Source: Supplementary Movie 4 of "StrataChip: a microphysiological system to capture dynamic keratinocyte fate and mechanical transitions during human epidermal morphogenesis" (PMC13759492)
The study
The authors grow human epidermal keratinocytes (Ker-CT line) on a collagen gel containing human dermal fibroblasts in a microfluidic chip, expose the top to air so that the tissue forms layers, and study cell fate, cell architecture and live cell behaviour in it.

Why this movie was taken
It is part of the live imaging of early layering, in untreated tissue described as "after 2 days in culture (post-ALI)" (ALI: air-liquid interface). It is not raw fluorescence but an Imaris 3D reconstruction of a confocal time-lapse of the F-actin probe Spy555-FastAct (z-step 1 µm). Each solid coloured surface is a reconstructed cell. The red cell outlined in white is the one the authors follow. A companion movie gives the bottom view; this one appears to be seen obliquely from above, though the paper does not state this. Single panel in a bounding box; frames 5 min apart, printed clock 0 to 60 min. Scale bar 10 µm.

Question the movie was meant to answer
How, if at all, do the shape and position of the highlighted keratinocyte change relative to its neighbours over one hour?

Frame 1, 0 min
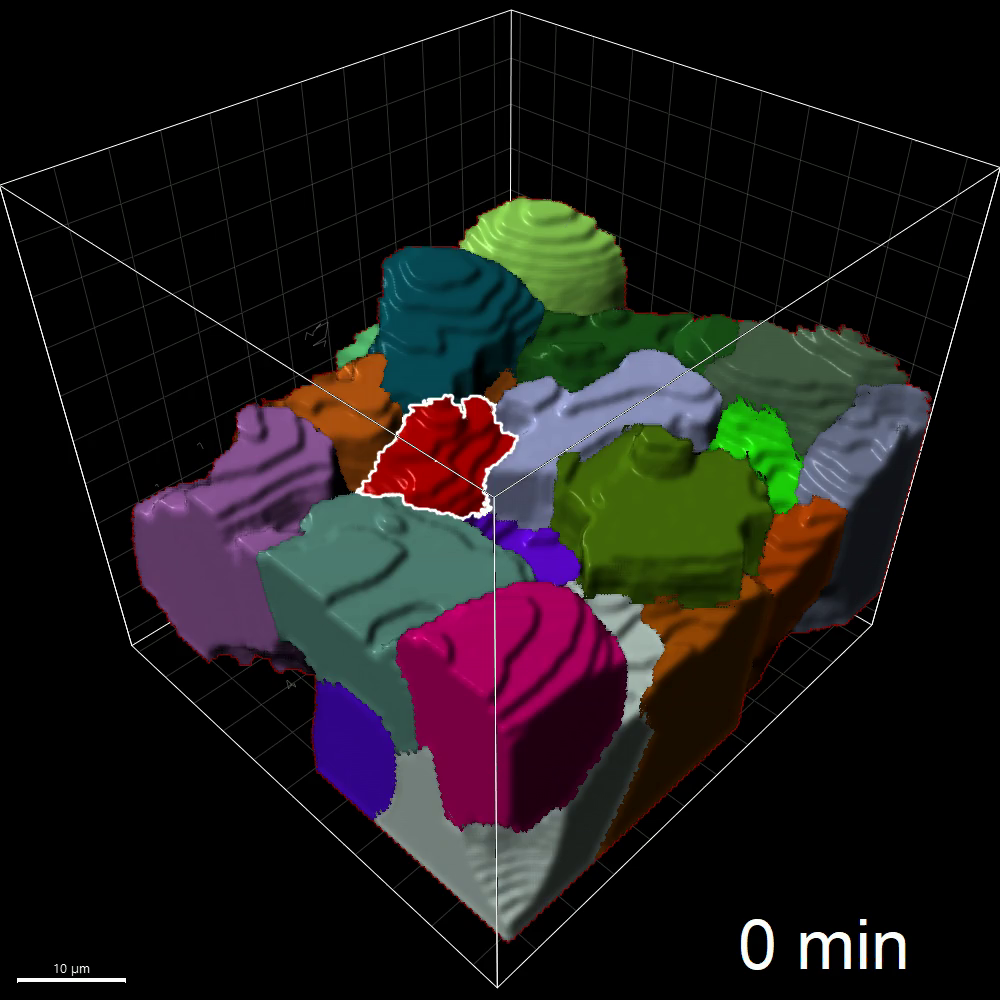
This is a young human epidermis in the process of becoming layered. Basal keratinocytes grow on a collagen gel populated by dermal fibroblasts, which in skin supply matrix and growth factors. Exposure to air promotes differentiation and stratification. In other epidermal systems keratinocytes reach the upper layers by oriented division or by delaminating, which is favoured by weaker hemidesmosomes (PMC13120672) and by desmoglein 1-driven actin remodelling that lowers tension at adherens junctions (PMC5849617). The F-actin probe marks the cell cortex, so each solid body is a segmented keratinocyte; fate and force are not reported directly.

The tissue is already packed and partly layered: one keratinocyte overlies another at the near corner. Its rough top is not the air surface, because the companion F-actin section shows thin flat cells roofing the tissue, which this reconstruction mostly leaves out. The outlined keratinocyte shows only an irregular, sloping upper patch, roughly 10 to 12 µm across, low beside a much taller cell. Its base is hidden here, but in the companion bottom view the same cell has a crescent base about 30 µm long, so it starts as a basal cell. The next hour tests whether it keeps that base.

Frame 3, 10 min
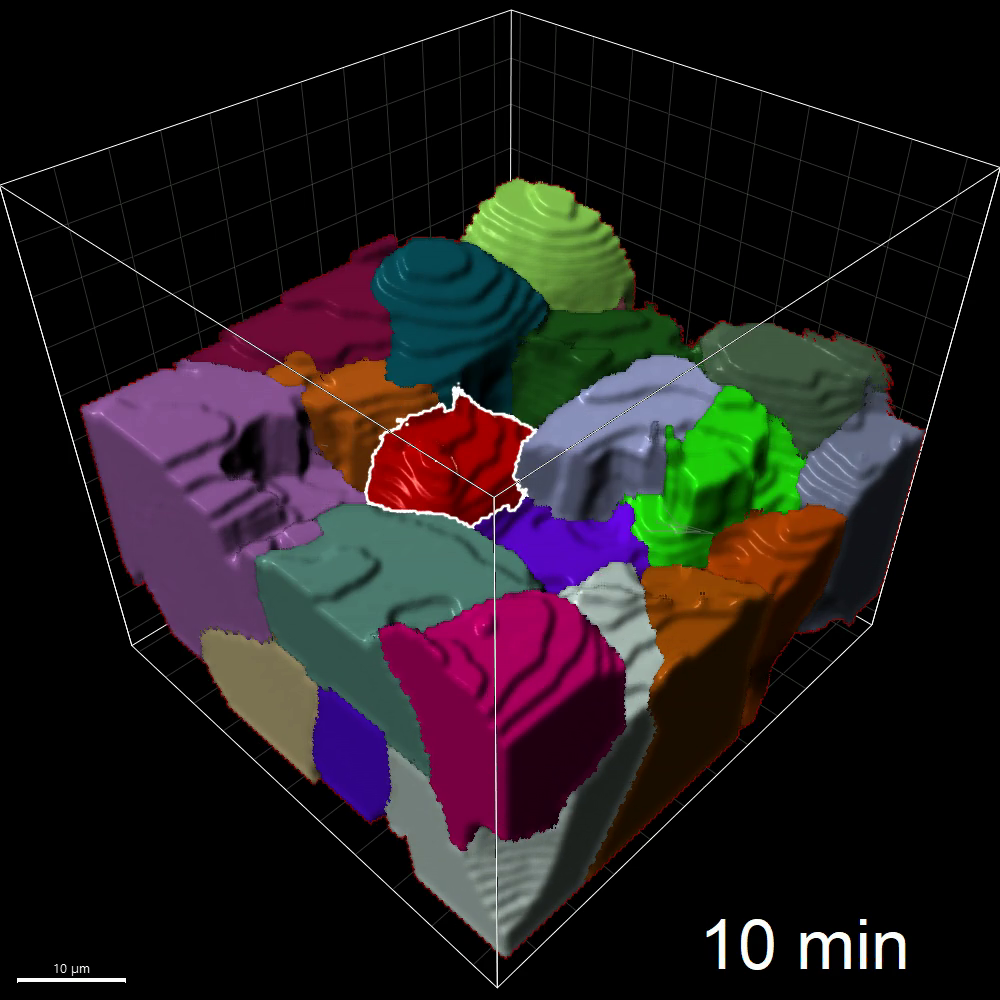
The highlighted keratinocyte shows more of its upper surface within the packed layer, without rising. Its tapered side has become blunt by 5 min and rounded by 10 min, leaving a broader, more convex face about 14 µm across, while its top stays well below the tall neighbour. Reshaping over minutes fits cortical actomyosin and junctions adjusting; it is too fast for differentiation to be the direct driver, though differentiation may have primed it earlier. Pressure from neighbours, or uncovering of surface they had hidden, could give the same outline. The top alone therefore cannot show delamination. In the companion F-actin section of what appears to be this cell, the base narrows from about 21 to 18 µm while the summit stays about 25 µm above the gel, an early sign that any change is basal.

The tall neighbour also ends with a rounder top over a narrower waist, so the remodelling may be shared. A large superficial cell nearby is absent at 10 min, exposing cells beneath. Shedding is possible, but no detachment is seen, and other bodies abruptly appear or enlarge at the volume's edge, so changed segmentation is more likely.

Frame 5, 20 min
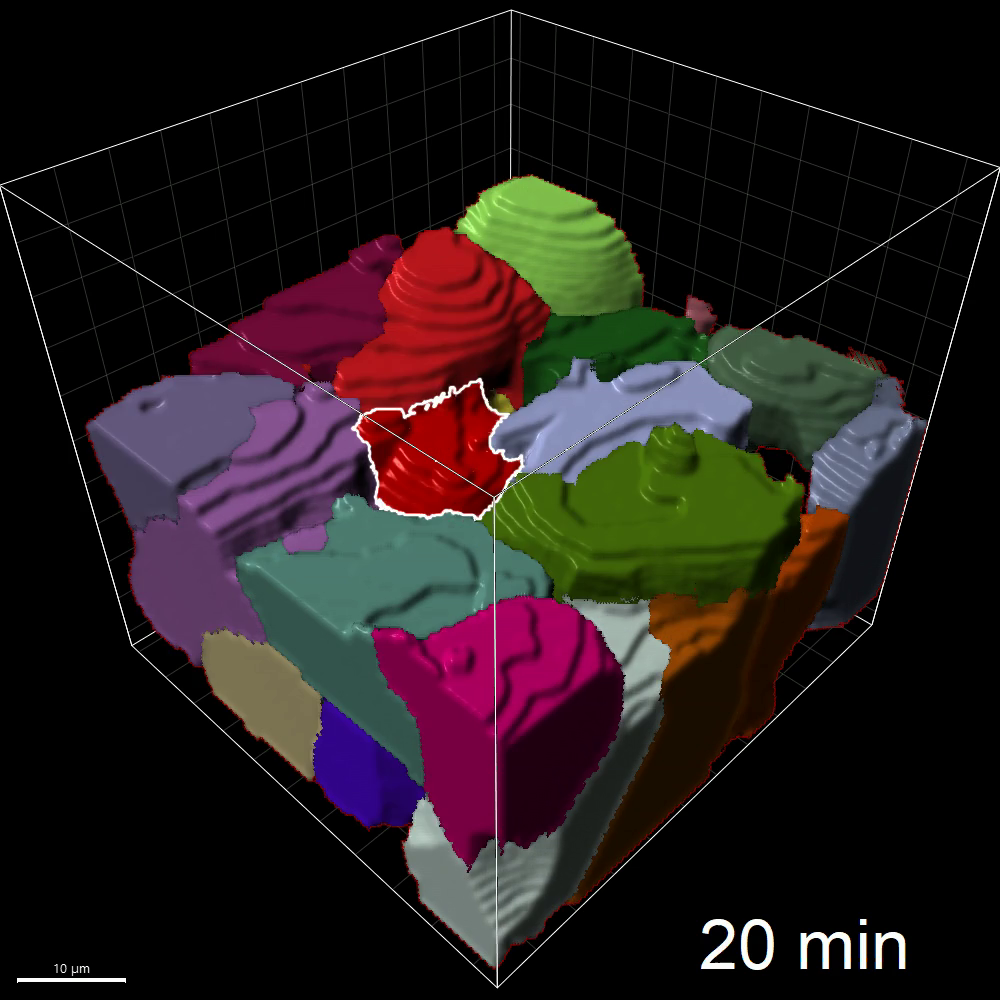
The highlighted keratinocyte is changing outline without rising, while its base appears to narrow. The rounded face it had at 10 min becomes a peaked triangle by 15 min and, by 20 min, an angular shape, broad on the side toward the tall cell and indented where the pale neighbour abuts it. Its top stays well below the tall cell. Shifting junctional tension, neighbour pressure or redrawn boundaries could give this back-and-forth, but it does not argue against delamination: in the companion F-actin section the base shrinks from about 18 to 16 µm, with dense actin beside it, while the summit keeps its height above the gel.

A broad, flat keratinocyte, nearly 30 µm across, lies over several cells again, partial at 15 min and complete at 20 min. It is probably the superficial cell missing at 10 min, which argues against shedding and for a lapse in segmentation. Its spread form fits early suprabasal layering. The tall cell keeps its dome but loses the narrow waist, so my suggestion of shared remodelling weakens: its new identity and broad base coincide with loss of the adjacent body, probably a merged segmentation.

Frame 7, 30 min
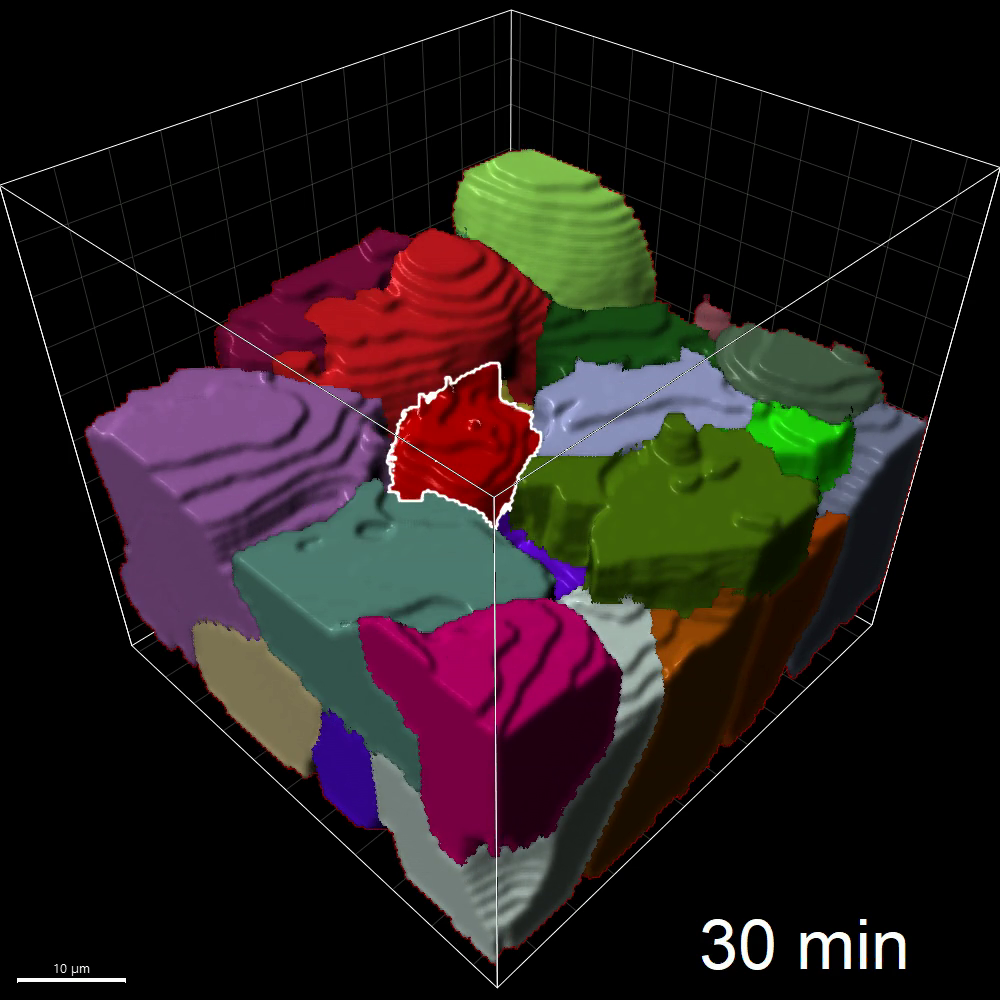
The highlighted keratinocyte becomes narrower and more upright as its base narrows. The arm beneath the tall cell is still present at 25 min and withdrawn by 30 min, while the indentation beside the pale neighbour shallows and then bulges outward. Its peak moves about 2 µm across the view, mostly upward. Some neighbours shift the same way by up to about 1 µm, so its own rise is small, and it remains well below the tall cell. The companion views explain why little ascent is needed: the summit already lies just under the thin roof cells, while the base narrows from about 16 to 11 to 13 µm between bright actin foci. This is consistent with early delamination, although contact with the gel persists.

The domed cell farthest back rises more clearly, by 2 to 3 µm, and broadens slightly. Swelling, rounding or upward displacement could do this, but the volume's edge cuts it, so lateral entry is also possible.

The flat superficial keratinocyte loses its inner half at 25 min and largely regains it by 30 min. Such a quick reversal again favours lapsed segmentation over retraction, as does the tall cell's new side shoulder, which appears as neighbouring bodies are reassigned.

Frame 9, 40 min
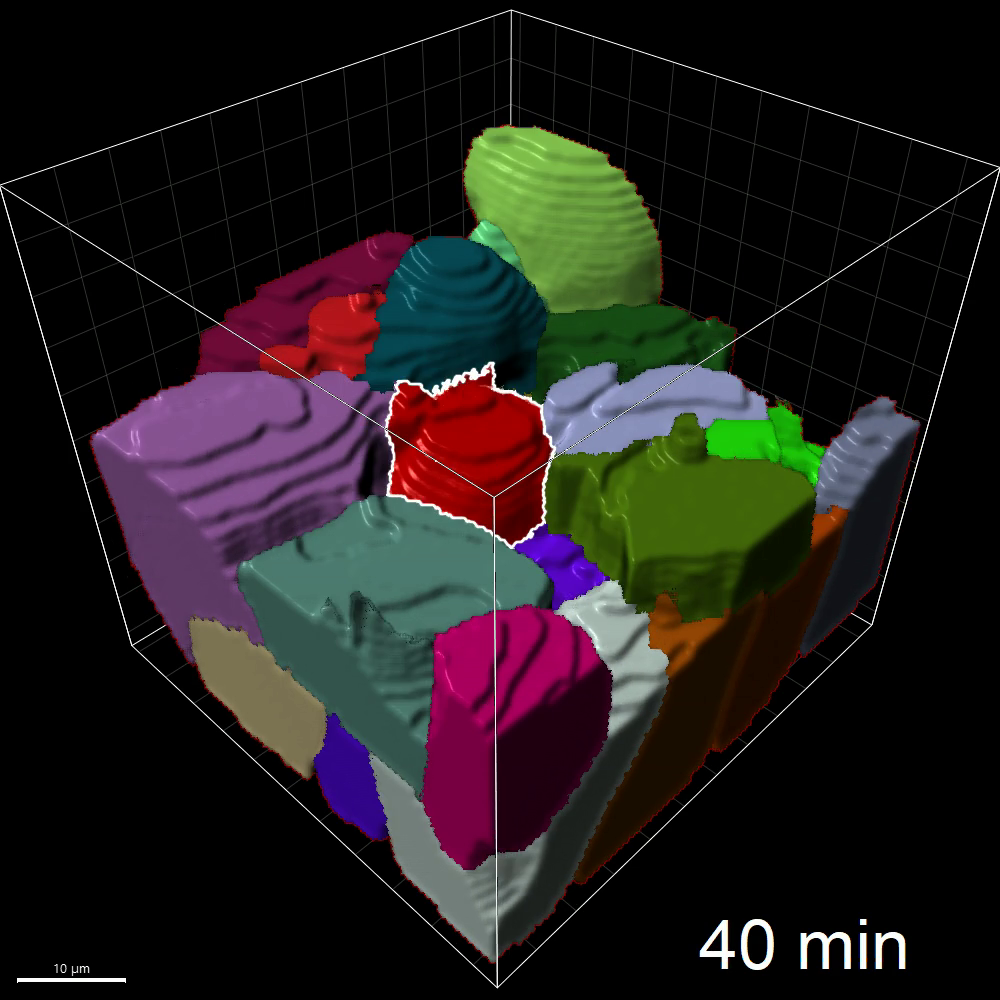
The highlighted keratinocyte is probably delaminating: its upper body rounds out as its foot closes. In this view it still tapers at 35 min, then by 40 min has a broad, gently domed upper surface, about 15 µm across, with only a thin spike where the peak was. The spike stays at about the same height and the cell remains below the tall neighbour, so spreading or rounding dominates over ascent. In the companion bottom view its underside falls from about 340 to 280 µm² and loses the crescent's horns; in the F-actin section the gap at its foot fills with dense actin by 35 min. That could be a contracting stalk or neighbours' protrusions; the probe cannot tell them apart. The flat superficial cell's inner edge withdraws by about 3 µm in two steps, and the cell in front recedes, revealing more of the highlighted cell's lower flank, so uncovering accounts for some of the apparent growth.

The domed cell farthest back rises another 2 µm or so while its visible lower margin barely moves, making progressive elongation or tilting more likely than flicker, though the volume's edge still cuts it. The tall cell's shoulder becomes a separate body again and its dome does not rise, supporting merged segmentation.

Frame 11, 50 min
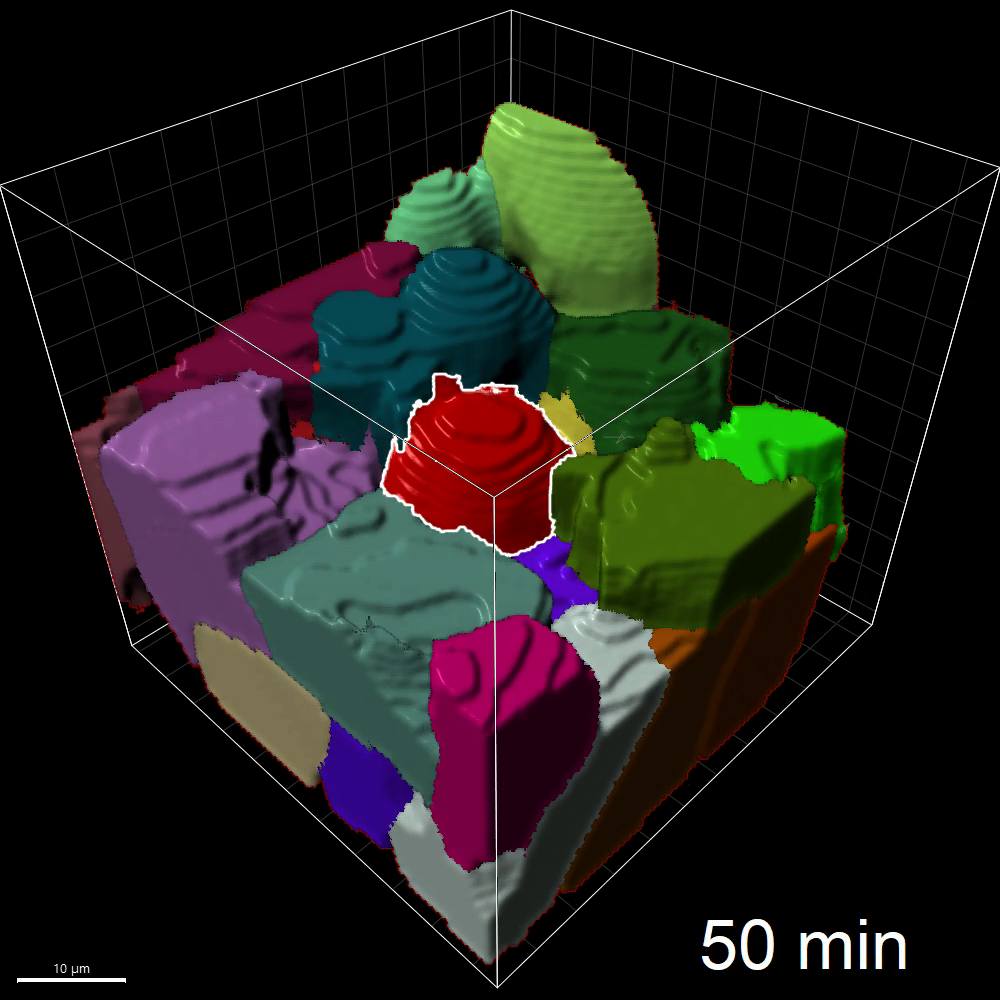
The highlighted keratinocyte continues to round up as it leaves the basal layer, without climbing past its neighbours. It becomes a regular dome by 45 min, about 16 µm across, and keeps that form at 50 min with a sloping shoulder on one flank. Its dome and base drop about 1 µm across the view, as does the tall cell, so their relative height hardly changes. The companion bottom view shows its underside contracting into a compact patch, about 280 to 230 µm², and by 50 min the F-actin section shows its foot reduced to a point while a thin cell profile spreads beneath it. Neighbours thus appear to close the gap as it leaves. The pale neighbour is missing from 45 min, but a similarly coloured body at the volume's edge disappears in the same frame, so lost segmentation is likely and uncovering explains part of the dome's visibility. The 40-min spike should not mark a stable summit.

The broad cell beside that shoulder is not the flat superficial one: it has a large basal footprint. Its inner half is a separate body at 45 min, then rejoins it, lower and ragged, while its footprint stays stable, so lapsed segmentation is likelier than collapse.

The farthest domed cell gains another 2 µm or so in two steps, against the shared downward shift, supporting elongation or lateral entry. The smaller dome beside it, a tip at 40 min, is filled out by 45 min; it is the upper part of a cell already seen in the bottom view, not a new cell.

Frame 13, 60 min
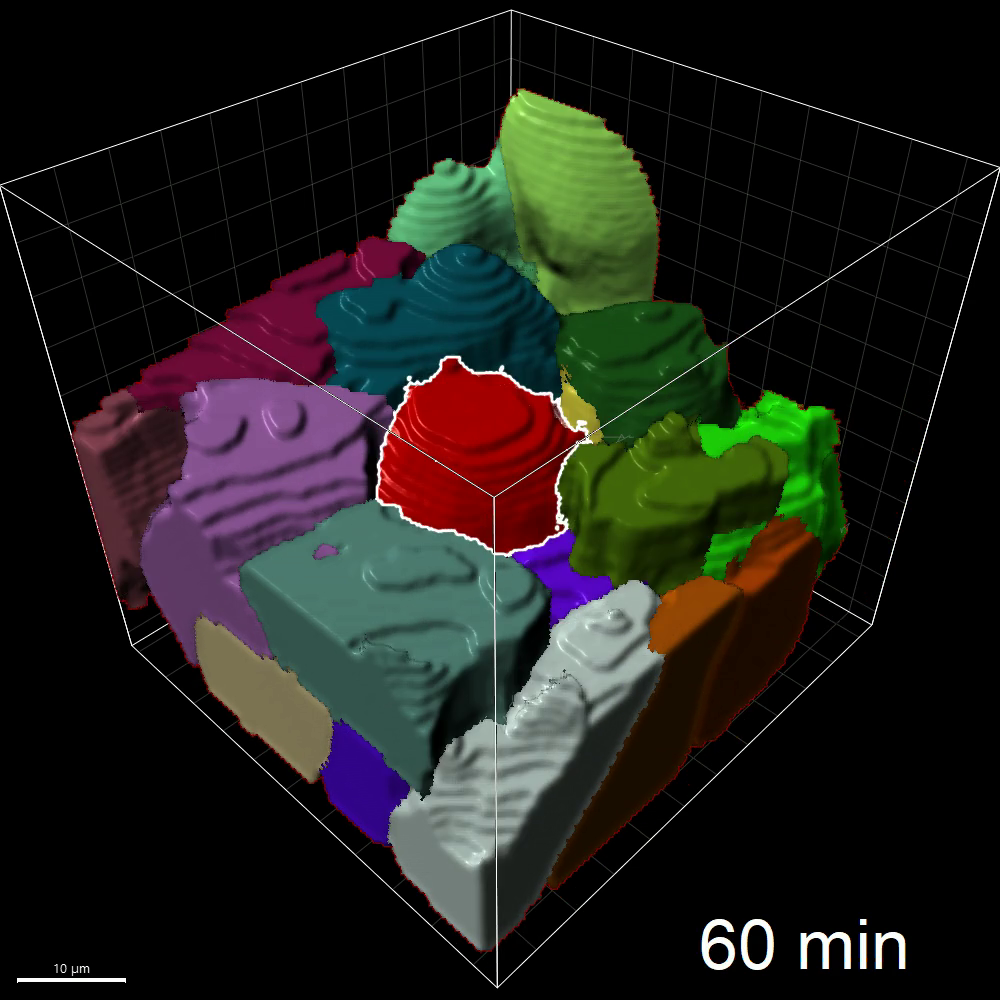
The highlighted keratinocyte ends the hour as a broad, steep-sided dome whose base has largely left the gel. Its sloping shoulder is filled out by 55 min and stays so, while its summit flattens and widens by 60 min. The dome rises about 1 µm more than the tall cell, only about one z-step, and stays well below it. The companion bottom view leaves only a small underside patch, about 150 µm² and edged by gaps, while the F-actin section shows a rounded underside about 8 µm above the gel with a cell profile beneath and a dense actin stalk at one side. Delamination is therefore well supported, though a last thin contact may remain. Cortical rounding and squeezing by neighbours probably act together, but neither force is measured.

The superficial keratinocyte at the near corner, present at 55 min, is gone by 60 min, leaving a hollowed bed in the cell beneath. Shedding is possible, but another edge cell loses its outer corner simultaneously, so failed segmentation is likelier, and no later frame can decide. The broad basal cell beside the highlighted one splits into three bodies, then largely rejoins.

The farthest domed cell gains about 1 µm by 55 min, then stops rising and narrows beside the smaller dome, which argues against simple swelling.

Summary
This two-day air-exposed epidermis is a packed tissue already roofed by thin flat cells, and the highlighted basal keratinocyte leaves its basal layer during the hour. In other epidermal systems weaker hemidesmosomes raise delamination (PMC13120672), and desmoglein 1 promotes it by remodelling actin and lowering adherens-junction tension (PMC5849617). This movie shows only reconstructed upper surfaces, so forces are inferred and the base must be read from companion views.

From above, the cell begins low and sloping, becomes rounded by 10 min, angular by 20 min and narrow and upright by 30 min. From 40 min it broadens, forms a regular dome by 45 min and is wide and steep-sided by 60 min. Meanwhile the companion views show its base narrowing, its foot filling with dense actin by 35 min and neighbours closing beneath it by 50 to 60 min. Several other cells vanish, split or merge between frames, mostly through unstable segmentation.

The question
The highlighted keratinocyte changes from a low, irregular wedge to a broad dome (0, 20, 30, 50 and 60 min). Its visible width grows from about 12 to 18 µm and its visible area more than doubles, from about 100 to 230 µm², partly by uncovering. Its visible centre shifts about 3 to 4 µm toward the pale neighbour's former place. Its summit gains only about 2 µm on the tall cell and stays well below it. This view alone shows reshaping and little ascent. The companion bottom view adds the decisive change: its underside shrinks from about 350 µm² at 20 min to 150 µm² at 60 min, while an adjacent basal cell's stays nearly constant. In the F-actin section its summit lies 24 to 27 µm above the gel throughout, yet its underside ends about 8 µm off it. The cell therefore delaminates by withdrawing its base rather than by climbing, probably with a last thin contact. These are projected or single-section distances.

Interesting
1. Dense actin gathers at the cell's foot before the gap beneath it closes, strongest at 35 min. It could be the leaving cell's contracting stalk or neighbours' protrusions. I am confident of the actin but not of its owner. Mosaic F-actin labelling with a myosin reporter, and ablation of the focus, would separate these.

2. The farthest domed cell rises roughly 10 µm across the view by 55 min. In the bottom view its corner footprint shrinks and is gone by 35 min, so it might be a second departing cell, but the volume cuts it and lateral movement fits too. The smaller dome beside it belongs to a cell seen from below since 0 min, so division need not explain it. Low confidence in the cause; a wider field with a nuclear marker would test it.

3. The superficial near-corner cell narrows, mostly in one step at 35 min, and is absent at 60 min, leaving a hollowed bed. It could be retracting or shedding, but the abrupt steps favour segmentation. Low confidence, since it is cut by the volume. Longer imaging with membrane and death markers would test this.

